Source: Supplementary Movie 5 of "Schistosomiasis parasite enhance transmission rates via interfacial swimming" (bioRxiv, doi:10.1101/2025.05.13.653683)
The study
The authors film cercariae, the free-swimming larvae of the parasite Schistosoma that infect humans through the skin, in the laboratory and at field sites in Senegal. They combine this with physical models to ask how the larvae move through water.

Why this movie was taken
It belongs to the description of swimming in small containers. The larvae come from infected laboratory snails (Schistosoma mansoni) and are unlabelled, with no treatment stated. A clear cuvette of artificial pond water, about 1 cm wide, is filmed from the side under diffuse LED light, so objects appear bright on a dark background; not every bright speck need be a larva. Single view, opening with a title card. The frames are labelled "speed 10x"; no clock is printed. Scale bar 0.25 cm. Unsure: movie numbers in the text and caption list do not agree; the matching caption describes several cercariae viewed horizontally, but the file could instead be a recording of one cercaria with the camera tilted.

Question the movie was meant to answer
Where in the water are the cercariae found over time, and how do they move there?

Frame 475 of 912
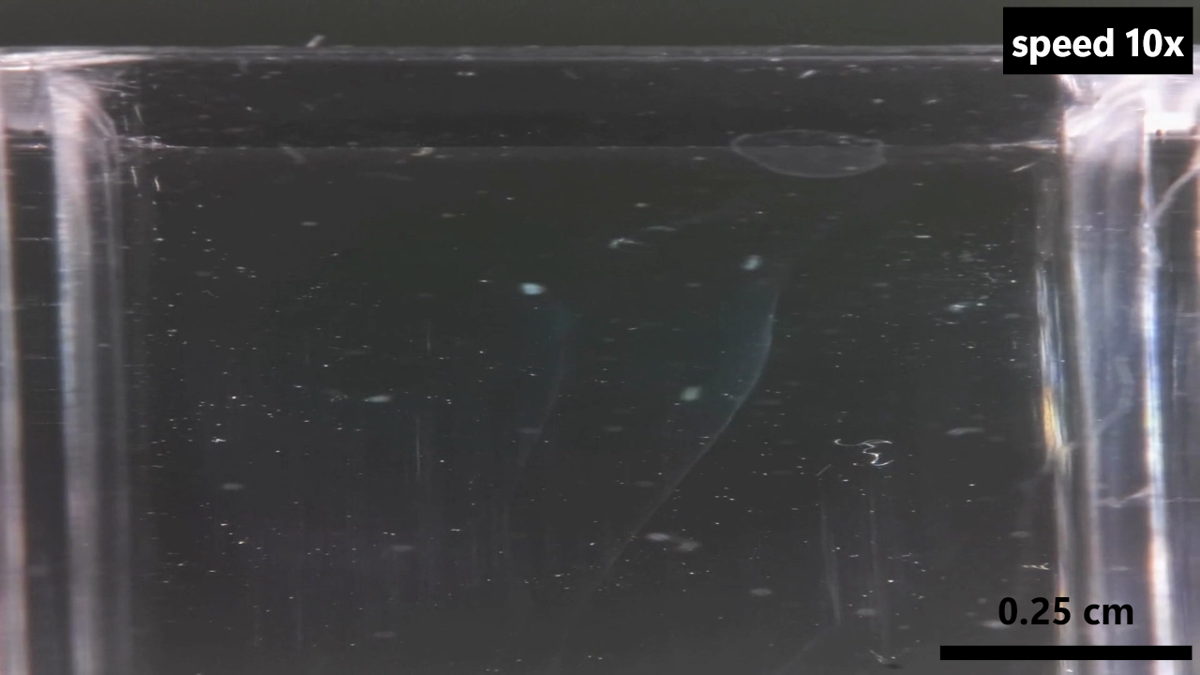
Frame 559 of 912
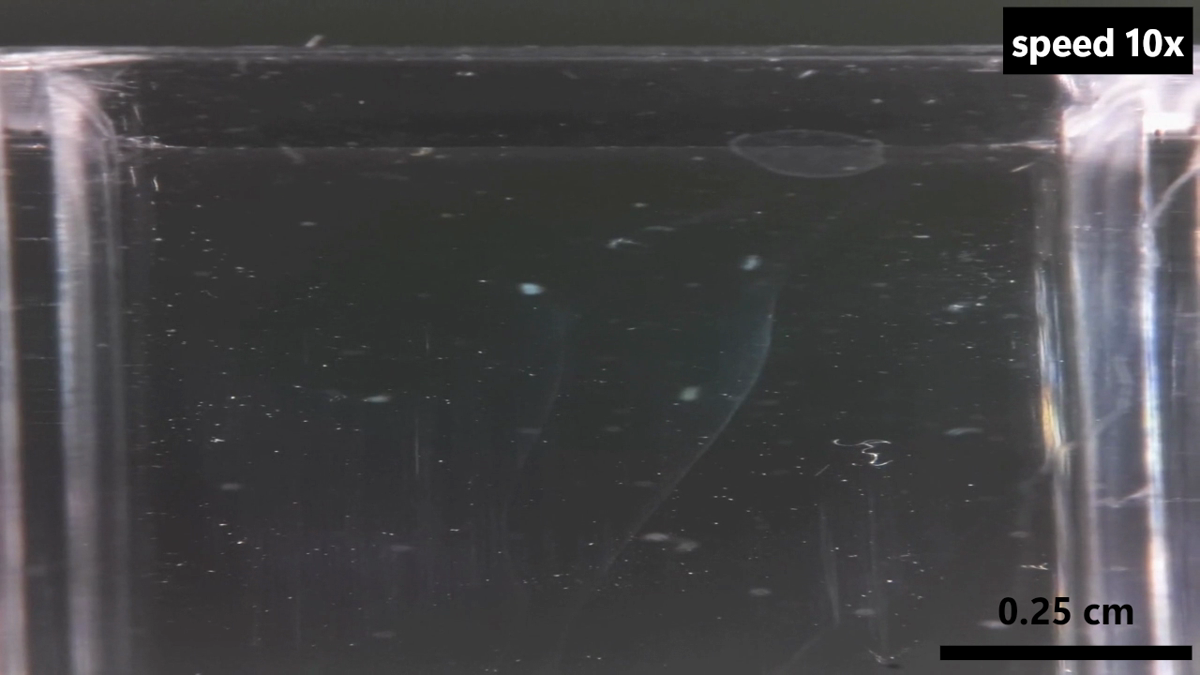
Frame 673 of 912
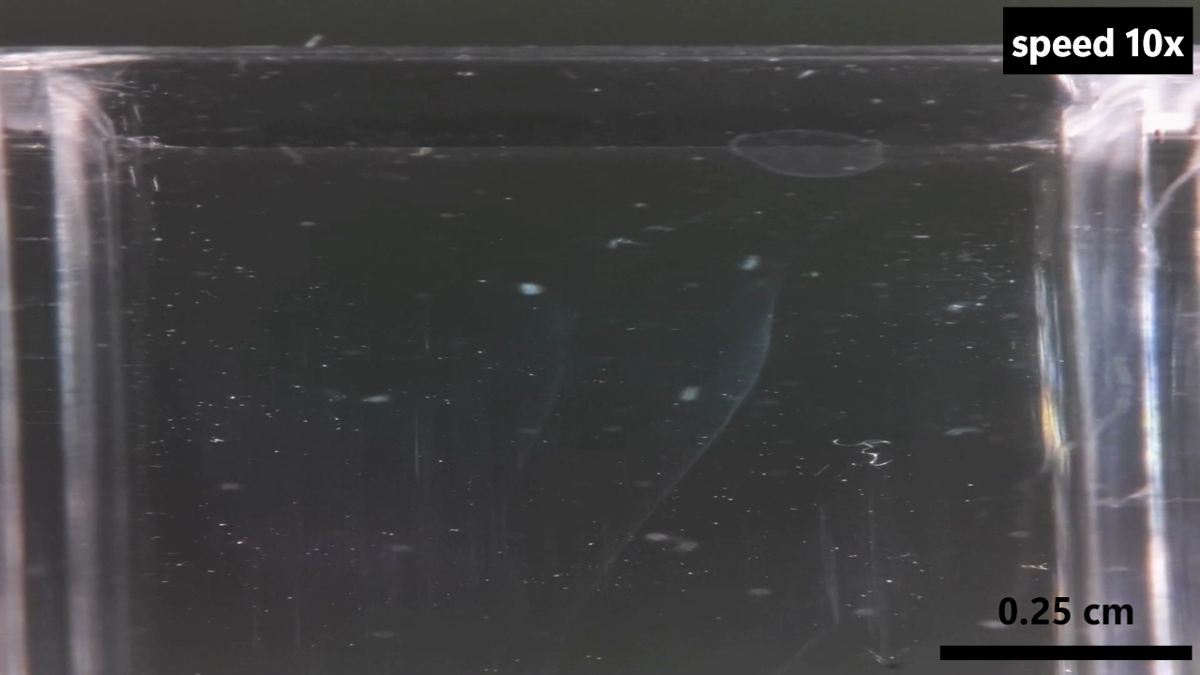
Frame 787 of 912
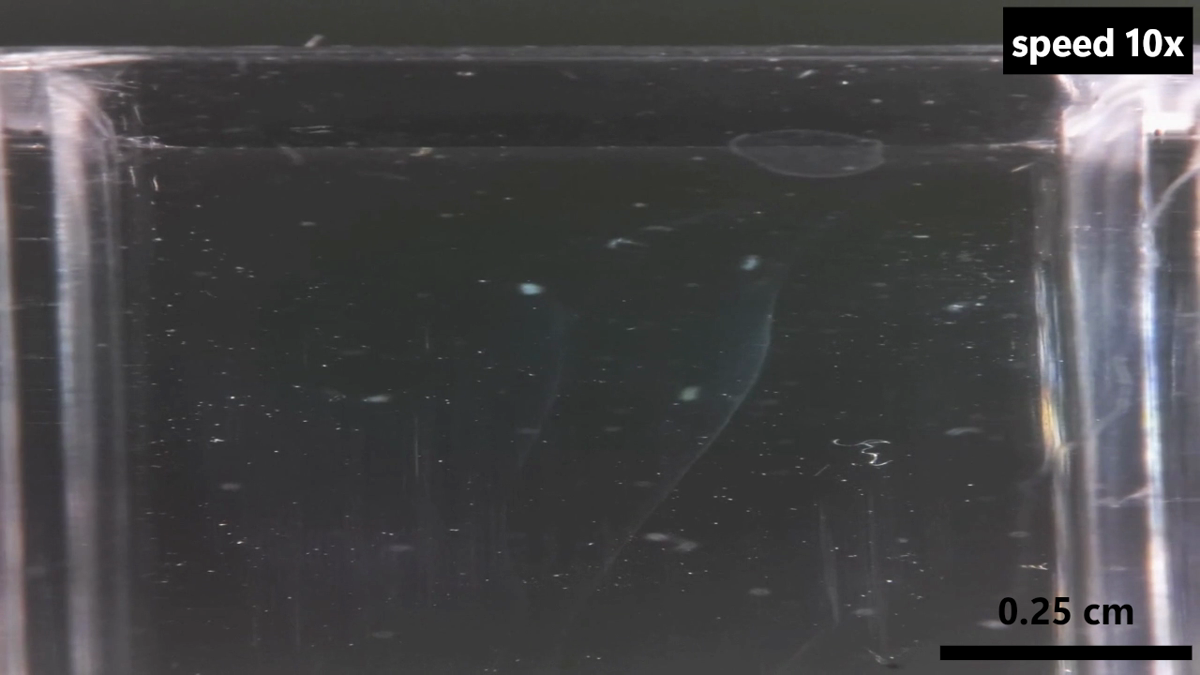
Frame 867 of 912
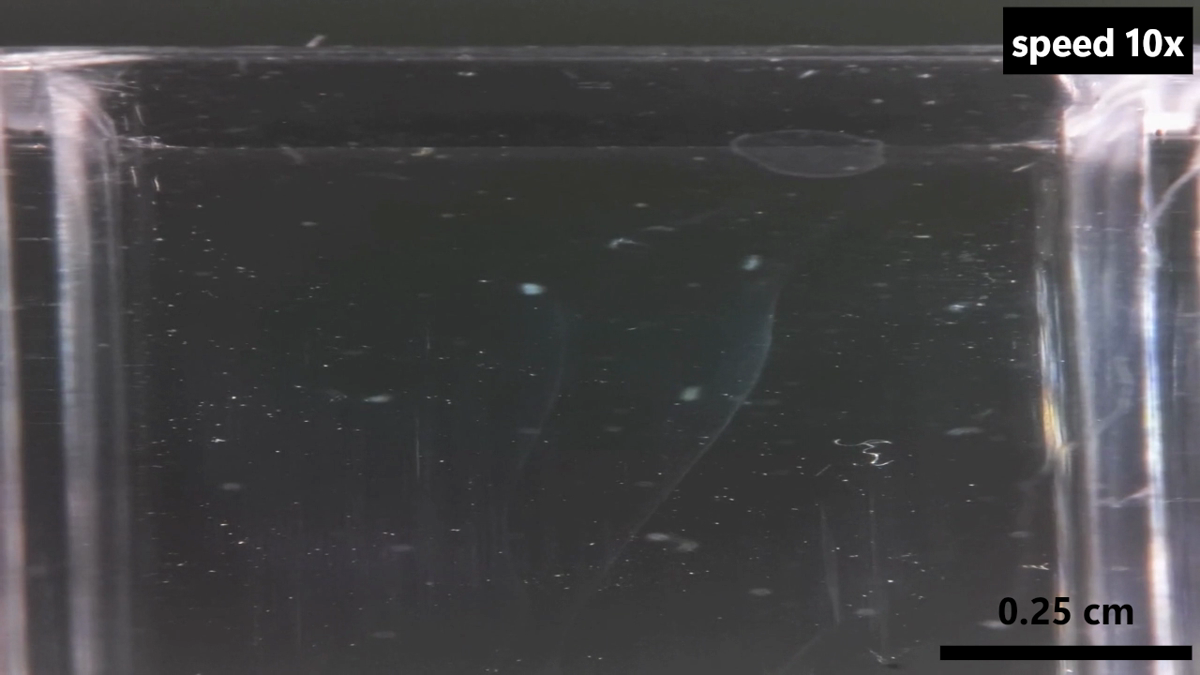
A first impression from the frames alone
On stopping, the larva pivots: the head sinks while the tail end stays at the surface. Seen: the body and its apparent reflection open into a V joined at the tail end, with the head end about 0.1 mm down. Similar dips occur near frames 165-171 and 551-557. Inference: the tail tip is pinned at the interface and the heavier head swings down, so surface tension may carry part of the weight. Slow viscous settling over only about 2 s, with a residual tail beat, is the main alternative.

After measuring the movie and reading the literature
Stopped larva tips head-down from its tail end
In one film, when a schistosome larva paused under the water surface its heavy head dropped while its tail end stayed near the surface for a second or two, but in the longest pause the tail end sank as well, so a lasting attachment to the surface is not shown.

Limits first: no test of attachment was possible. The films cannot resolve a contact line, there is no non-beating control, and the longest pause went against lasting pinning.

The larva swims tail-first just under the water surface with its heavy head slightly low. When it pauses, the head drops. This was seen in 5 of 5 pauses found in the main movie. The tail end could be followed in 4, and in 3 of those it stayed within about 20 um while the head fell. The clearest case is the one reported, frames 623-629: body and mirror image form a V closed at the tail end, and the head goes from 32 to 88 um deep in about 2 s. It is also the only steady case clear of a bright edge that could hide a moving tail end. All cases are probably from one larva.

In the fourth measurable pause, about 4 s long, the tail end stayed at first and then descended at up to about four fifths of the head's rate. The first reader named this as the result that would refute pinning. In the cuvette movie with several larvae (file05), one larva tips in the same way, and a near-vertical larva in the same field sinks with both ends together.

Something does slow the departure. At the paper's sinking speed of 0.1 mm/s the tail end should have dropped 0.1-0.2 mm in 2 s, and rotation alone is too slow to cancel that. But the head is also slow, at 0.03-0.046 mm/s, slower than a body simply hinged at its tail should fall. In addition the tail end slides sideways by 0.1-0.2 mm. Slow viscous separation from the surface is my best reading, at about even odds; capillary contact and leftover tail beats are each about one in five. My own open-water speeds of 0.133 and 0.151 mm/s (a third track gave 0.265) are a poor control, because the water circulates at similar speed.

The source paper reports near-surface sinking (Fig. S5C, S6), tail-tip contact while swimming (Fig. 4D) and a model with a surface force on the tail (Fig. 2B), and says stopping frees the larva. What remains new is the tipping sequence itself and the short delay before the tail end leaves. Opened papers and searches gave nothing closer.

This is a small, real detail of how a larva starts to leave the surface. A high-speed side view that includes a pause, with a non-beating control in still water, would decide the cause.

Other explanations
1. Capillary pinning of the tail tip, surface tension carrying weight (about 20%). For: closed vertex in D, steady tail end in C; in file08 the tail end reaches the bright surface line while swimming. Against: tail end leaves in E (1 of 1 stop longer than 3 s); contact slides sideways in D; pinning at the tail alone does not explain the slow head; no dimple resolvable; authors state no hydrophobic patch.
2. Residual weak tail beating (about 20%, raised after the head-speed check). For: slow head in every stop, sideways slide in D, changing body shape in C. Against: sharp, unblurred body in A and C. A 13 Hz beat cannot be excluded at 0.67 s sampling.
3. Clipping by the band edge or meniscus (about 7% as the whole account; likely contributes in A and B). For: edge at y about 60; in file05 (789-801) a sinking larva's upper end reads a constant 107 because it emerges from behind the meniscus. Against: D is 17 px clear.
4. Two larvae rather than larva and reflection (<3%): limbs open symmetrically and move off together.

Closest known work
Nearest opened: the source preprint 10.1101/2025.05.13.653683 (text passages and figures). Same: head-heavy body, tail end at the surface, pauses near the surface, gravitational reorientation. Left as new: the tipping sequence at the start of a pause and a tail end that stays 1-2 s before leaving (3 of 4 measurable stops, probably one larva).
PMC2632657 (opened by keyword): S. mansoni and S. rodhaini cercarial behaviour in 16 categories; passages returned do not describe a tail held at the surface.
PMC7493345 (opened; terms 'water surface', 'sink', 'resting', 'attached' gave no match): Trichobilharzia szidati.
PMC3216251 and PMC2442878: abstract openings only, not opened (cercariae floating at the surface; cyclical swimming).
Older closed-access work on tail-up sinking and hanging from the surface is recalled only and not tested. Seven searches found nothing closer.

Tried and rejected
Not possible here: imaging a dimple or contact line; killed or non-beating controls; surfactant; beat detection (13 Hz beat, 0.67 s sampling).
Came out against: tail end leaves in E; vertex slides in D; body shortens in C; head too slow for a simple tail hinge; open-water benchmark contaminated by circulation.
Dropped: the earlier suggestion that rotation itself keeps the tail end still (fails by about sixfold); tracking by largest difference after 633 (locked on debris); component ends in E (threshold bias); of four file05 sinking tracks one was lost and one gave 0.265 mm/s, which I had set aside and report here; file05 event 789-801 (occlusion). The a check search for stops in open water returned mostly flickering wall glare and no sinking larva, so this larva gives no sinking control of its own.

